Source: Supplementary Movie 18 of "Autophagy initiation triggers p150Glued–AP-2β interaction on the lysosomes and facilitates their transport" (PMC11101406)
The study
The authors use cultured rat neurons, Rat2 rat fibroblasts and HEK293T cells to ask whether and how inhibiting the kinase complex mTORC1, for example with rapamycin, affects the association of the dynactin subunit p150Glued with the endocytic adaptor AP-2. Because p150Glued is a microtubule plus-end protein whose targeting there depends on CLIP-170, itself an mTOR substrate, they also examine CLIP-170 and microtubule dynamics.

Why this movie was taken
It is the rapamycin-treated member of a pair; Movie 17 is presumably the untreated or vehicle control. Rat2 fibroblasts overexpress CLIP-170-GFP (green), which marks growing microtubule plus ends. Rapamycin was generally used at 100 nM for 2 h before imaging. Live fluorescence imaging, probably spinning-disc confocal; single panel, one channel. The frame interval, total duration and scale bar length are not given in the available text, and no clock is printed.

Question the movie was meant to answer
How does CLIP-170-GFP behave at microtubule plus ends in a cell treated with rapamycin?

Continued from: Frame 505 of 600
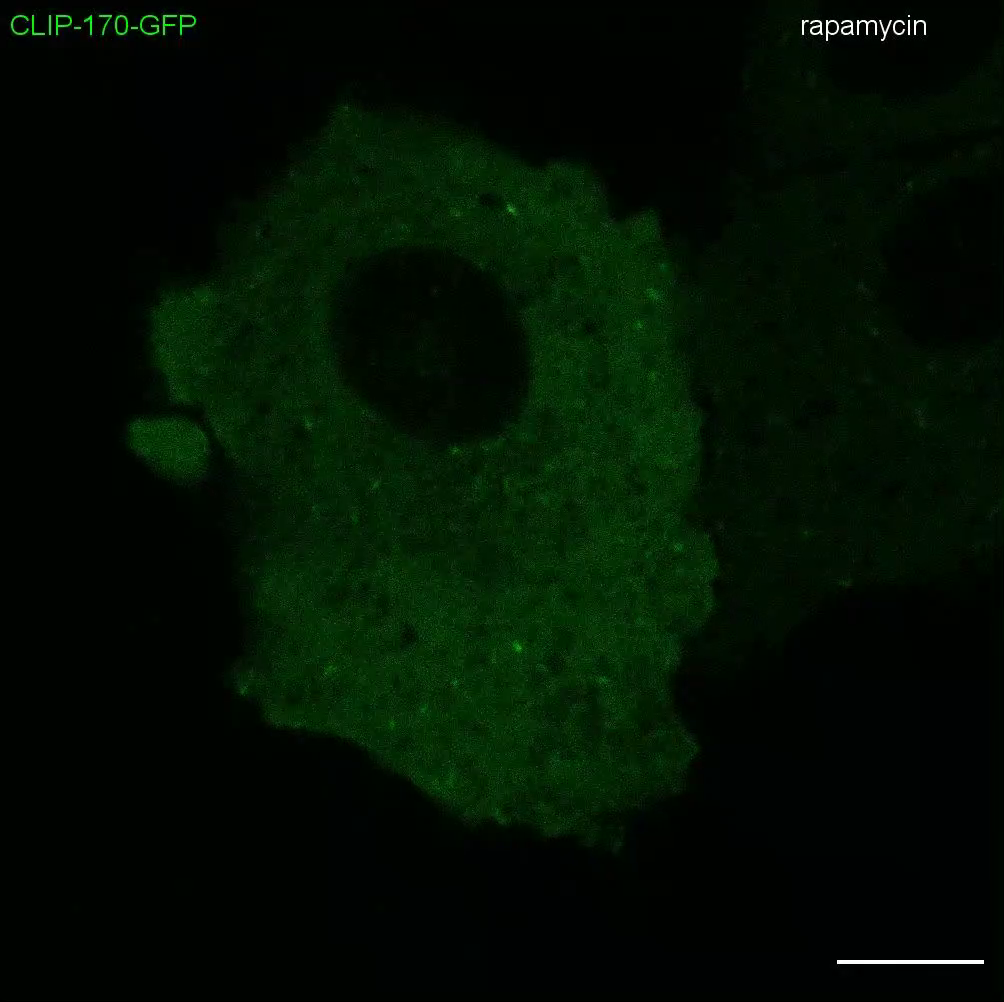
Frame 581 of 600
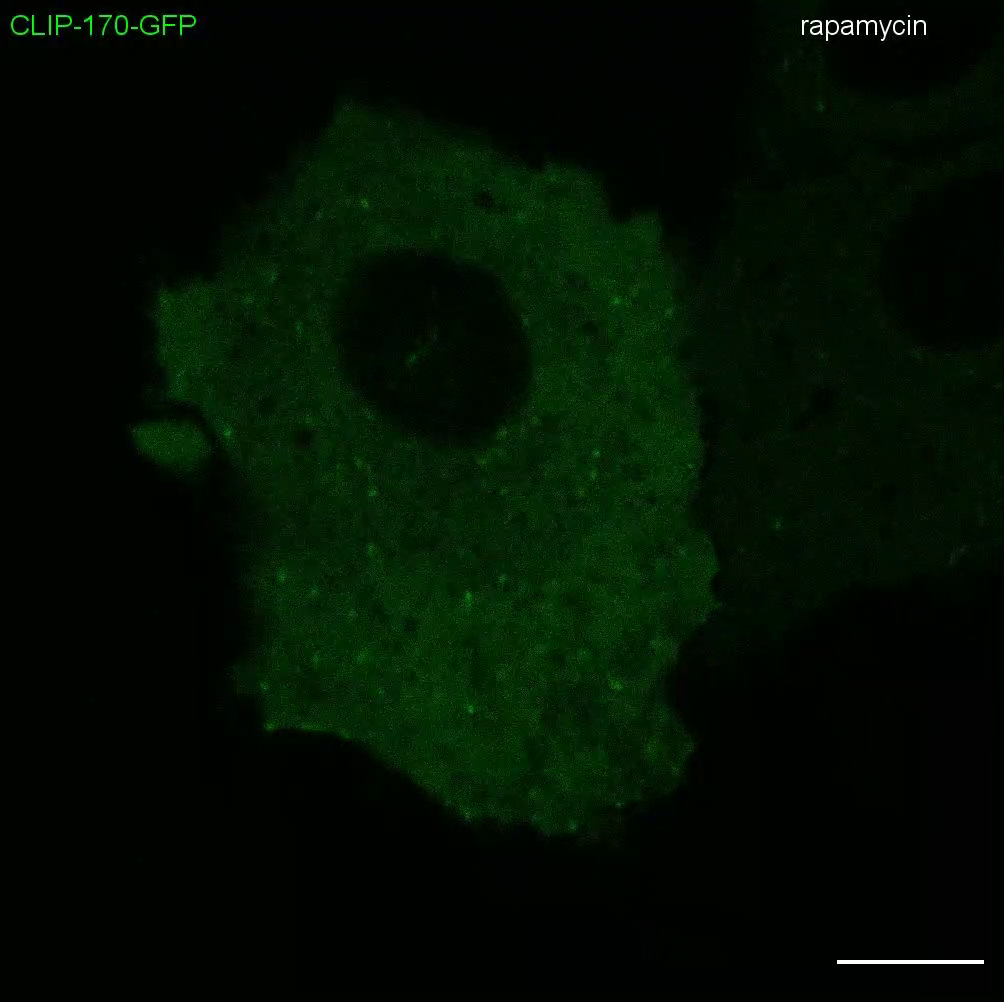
Microtubule growth falls to its sparsest and then recovers under rapamycin: visible plus ends increase by about half in the last part of the interval. A few ends first appear below the nucleus and along the neighbour-facing side and lower margin, then short CLIP-170-GFP comets return through most of the lower cytoplasm and around the nucleus. The upper cytoplasm keeps some ends but stays sparse, so the recovery is regional. The neighbour's comets do not rise clearly with it, which argues against focus as the only cause, and bleached GFP could not return this way.

In the middle of the lower region, an end advances toward the margin, and a spot then lingers near where it stopped for about fifty frames, shifting only slightly. A stalled or very slow end, or repeated loading at one site, would explain it. A second comet higher on the same line could be following the same track, but the two are far apart. At the lower margin, another end slides along the edge, again as if guided by the cortex.

A faint streak with a bright spot now lies over the nucleus, probably a microtubule growing above or below it, as fainter ends have done there throughout.

CLIP-170 therefore still loads onto plus ends late in the movie. Most comets are short, but this cannot be attributed to rapamycin from this cell alone.

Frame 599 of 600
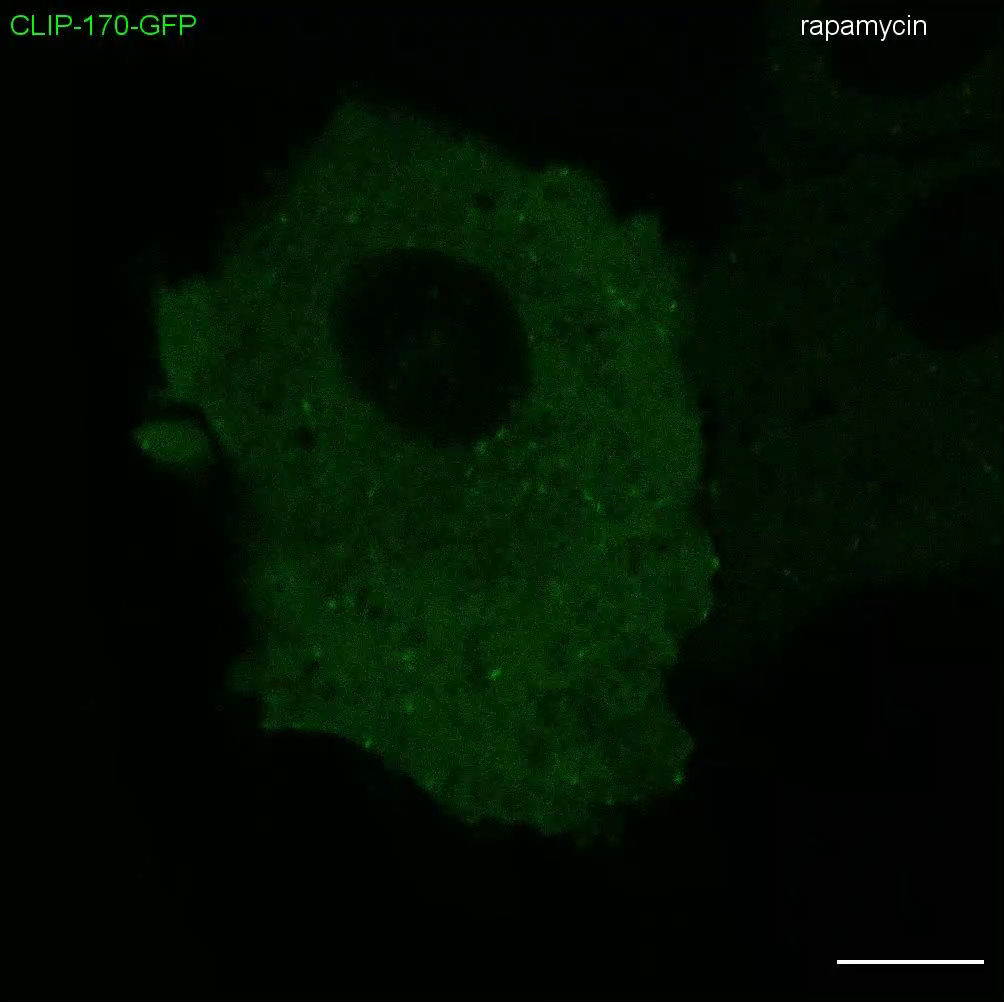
Plus ends are still loading CLIP-170 at the end of the movie under rapamycin, at about the number reached in the recovery, and a few labelled ends barely advance here. A bright spot in the lower cytoplasm appears early, holds its place, fades for a moment and brightens again at the same site. Another on the neighbour-facing side stays put before vanishing, and one at the lower margin moves a short way along the edge. The interval is so short that even an ordinary growing end would travel only a little, about its own length, so stillness is weak evidence for a stall. The first spot may be a paused or very slow end, or one site loaded repeatedly; CLIP-170 normally leaves a stalled end quickly, which favours repeated loading, but the momentary fade coincides with a video refresh and may not be real.

New short comets and streaks gather below the nucleus and toward the neighbour, while the streak over the nucleus fades, so turnover continues. Rapamycin-treated cells can therefore keep CLIP-170 on plus ends to the end of the recording; whether loading or growth is altered needs comparison with vehicle-treated cells.

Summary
Microtubules in this Rat2 fibroblast grow at their plus ends. CLIP-170-GFP, drawn from a soluble cytoplasmic pool, marks those ends as comets; in other work its end binding needs EB1 and tyrosinated tubulin (PMC3303835). No clock is printed, so times are frame numbers. At frame 1, long tapered comets surround the nucleus and reach the margin. Throughout, ends appear, advance a short way, fade and are replaced; most head away from the nucleus, some slide along the margin, and some cross over or under the nucleus. A cluster recurs below the nucleus toward the neighbour, probably near a nucleation site. Ends are too slow to travel from there to the margin within one interval, so comets appearing near the edge start or restart locally.

A slow decline underlies this turnover. From the first to the last frames, typical comet length falls by about a third, comets stand out less from the cytoplasm and fewer are visible, while the soluble signal dims by about a fifth. Visible ends also drop by nearly half between 360 and 419, are fewest near 550, and partly recover by 581. The lower corner away from the neighbour slowly retracts.

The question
In the rapamycin-treated cell, CLIP-170-GFP stays on plus ends as discrete comets from frame 1 to 599. It does not coat long lattices, form large patches or bundle microtubules, which strong overexpression can cause in other cells (PMC8664194). Comets turn over and many can be followed forward, so labelled ends are growing.

The vehicle-treated cell of Movie 17 behaves alike: discrete comets, continuous turnover, and a similar proportional fall in comet length and number. The decline here is therefore not specific to rapamycin. The rapamycin cell does have shorter comets, about three-quarters of the vehicle length at both start and end, and its moving ends advance about a fifth less per frame. That would fit somewhat slower growth, but it is one cell of each kind, the rapamycin cell has brighter cytoplasm (which hides comet tails), and the frame interval is not given and must be assumed equal. An effect of rapamycin on loading or speed is possible, not shown. p150Glued and AP-2 are not visible here.

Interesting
First, comets shorten and dim in both rapamycin and vehicle cells. Imaging itself is a likely cause, through bleaching and perhaps light stress that slows growth; in other cells, nocodazole lowers growth speed and comet length together (PMC8606533). I am fairly sure of the change, not its cause. Imaging vehicle and drug cells at several light doses, with EB3 as a second marker and focus locked, would separate these.

Second, moving ends in the rapamycin cell are slower per frame than in the vehicle cell, and this holds when only bright comets are compared. Confidence that it is a drug effect is low. Tracking many cells matched for expression at a known frame interval, with and without rapamycin, would test it.

Third, the lower corner withdraws between frames 1 and 599 by about a quarter of the scale bar, and a patch beside the cell, apparently separate in this plane, becomes sharply bordered and holds a comet-like spot at 125. It may be a protrusion joined out of focus, receiving microtubules. The retraction is fairly certain; the connection is a guess. A membrane marker with z-stacks would test it.

Fourth, a few CLIP-170 spots barely move, such as one in the lower cytoplasm from about 532 to 582. Nearly stationary spots occur from the start and, among bright comets, are about as common in the vehicle cell, so they are neither late nor clearly drug-related. They could be paused ends, repeated loading at one site, or non-microtubule clusters. Two-colour imaging with labelled tubulin, plus FRAP, could distinguish them.

